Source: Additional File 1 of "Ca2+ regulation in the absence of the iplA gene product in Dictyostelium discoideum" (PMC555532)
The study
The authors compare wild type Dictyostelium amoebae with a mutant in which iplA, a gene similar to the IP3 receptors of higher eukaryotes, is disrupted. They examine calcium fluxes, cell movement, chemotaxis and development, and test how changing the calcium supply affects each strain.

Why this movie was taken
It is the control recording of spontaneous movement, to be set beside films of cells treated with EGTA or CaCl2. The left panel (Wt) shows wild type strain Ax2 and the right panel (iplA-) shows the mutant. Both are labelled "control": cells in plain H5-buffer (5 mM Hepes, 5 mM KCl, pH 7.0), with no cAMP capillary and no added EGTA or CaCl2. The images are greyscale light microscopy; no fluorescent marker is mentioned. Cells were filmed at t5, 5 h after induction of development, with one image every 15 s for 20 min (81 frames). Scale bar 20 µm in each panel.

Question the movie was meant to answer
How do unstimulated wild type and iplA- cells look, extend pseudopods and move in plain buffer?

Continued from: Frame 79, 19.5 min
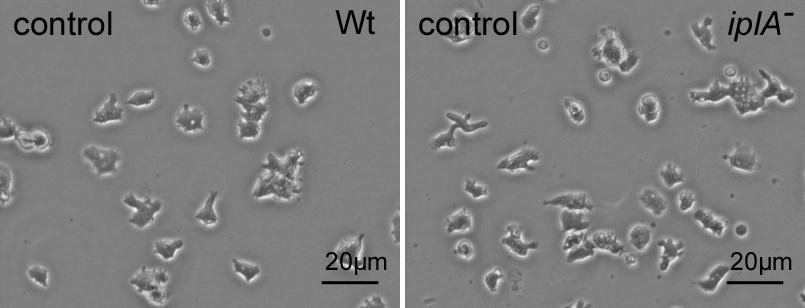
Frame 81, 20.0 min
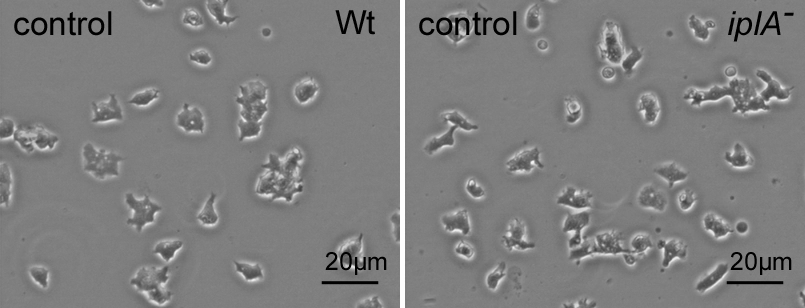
Cells of both strains end the recording still swapping protrusions, mostly without a lasting front. At the top of the *iplA⁻* cluster, one cell withdraws its long pointed end and shortens by 20.0 min, widening the gap to the cell beneath, probably through rear detachment and cortical contraction. The granular cell below instead sends a thin process along the substrate to its round neighbour, a new contact of unknown stability. The large haloed body's companion elongates away from it. The former traveller draws in an arm, leaving it and its neighbour joined only at a narrow neck.

In wild type, the lobed sheet and the three-armed cell become many-pointed, and a horned cell turns square.

Over 20 min, *iplA⁻* cells repeatedly protrude, retract and repolarise, so IplA is dispensable for these basal activities. It is also dispensable for uncued travel: one mutant cell ends about 33 µm from where it began, and another covered about 40 µm in under 10 min. In wild type, one cell moved 28 µm in its first 9 min and another 22 µm over the recording, while several of each strain moved less than 9 µm. So travel varies widely from cell to cell, and one field per strain cannot show a difference in mean speed or turning.

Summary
Starving *Dictyostelium* amoebae crawl when actin assembly pushes out pseudopods, adhesion holds them and myosin II retracts the rear. In this unstimulated control, both strains kept this machinery active for 20 min, most cells without settling on a lasting front. Wild-type and *iplA⁻* cells were irregular and many-pointed at 0 min, and within the first minute single cells extended, withdrew and re-extended. From 3 to 7 min, cells rounded up, drew out new axes and retracted narrow tails, probably by cortical contraction. From 8 to 12.5 min, some flattened into thin sheets, then contracted again. A few cells travelled: a wild-type cell moved 28 µm in its first 9 min, and an *iplA⁻* cell moved about 40 µm from 8.0 to 17.5 min. An *iplA⁻* compartment shrank and refilled at 4.0–4.8 min, as a contractile vacuole would. *iplA⁻* cells lined up end to end at 17.5 min but separated by 18.5, so no stream formed. A small body came away from one of them, but division was not established. A dark sphere beside a mutant cell, probably a dying cell, burst at 16.0–16.2 min. How Ca²⁺ contributes is inferred, since the movie does not report it.

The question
Partly answered. Unstimulated cells of both strains are compact, elongated or many-pointed, and extend pseudopods on several sides (0, 4.8, 9.0, 15.0 and 20.0 min). IplA is therefore not required for basal protrusion, retraction, spreading, change of axis or persistent uncued crawling. The mutant's rear retraction at 5.2–5.5 and 15.2–16.2 min and its long run from 8.0 min show this well. Of ten wild-type cells followed, six ended within 7 µm of their starting places and four moved 16–28 µm. Followed mutant cells ranged from under 10 µm to over 30 µm. The mutant field was rearranged faster: after 5 min, cell footprints still overlapped their old places by about 52%, against 71% in wild type, and by 47% against 56% when large groups and debris are set aside. In the CaCl₂ recording the order is reversed (59% mutant, 50% wild type), while under EGTA both keep about 87%. So this difference may belong to the field rather than the genotype. One field per strain and unequal crowding mean that equal speed, persistence or pseudopod frequency is not shown.

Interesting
1. *iplA⁻* cells may discharge contractile vacuoles normally. A compartment shrank and refilled at 4.0–4.8 min, and another vanished near 11.0 after nearly 2 min. In wild-type cells in water, vacuoles last about 0.5–2 min before expulsion [PMC7262877], which fits. I am moderately confident of the first, less of the second, because macropinosomes and focus changes look similar. Dajumin-GFP with a fluid-phase dye would separate them, and would allow discharge rates to be compared between strains.

2. Contacts are mostly temporary in both strains, yet each field keeps a group. The large wild-type body and the column beside it last all 20 min, but so does the *iplA⁻* group at the field's far upper side, while the mutant chain and a wild-type pair both break. A mutant adhesion defect is therefore not supported. One mutant pair shared a single outline from about 8.0 min and seemed to resolve into two parts by 12.5, which favours overlap over fusion. Confidence is low; nuclear and membrane labels, csA (gp80) levels and dissociation assays would test this.

3. Cells often contract before choosing a new axis (mutant 8.8–9.0 min; wild type 13.5–13.8). Rounding may erase old polarity, but some cells turn by side pseudopods (mutant 6.5–7.0), and the farthest-travelling mutant forked without rounding (16.5–17.5), so confidence is moderate. Imaging LifeAct and GFP-myosin II with a Ca²⁺ reporter could test the order and any link to Ca²⁺.

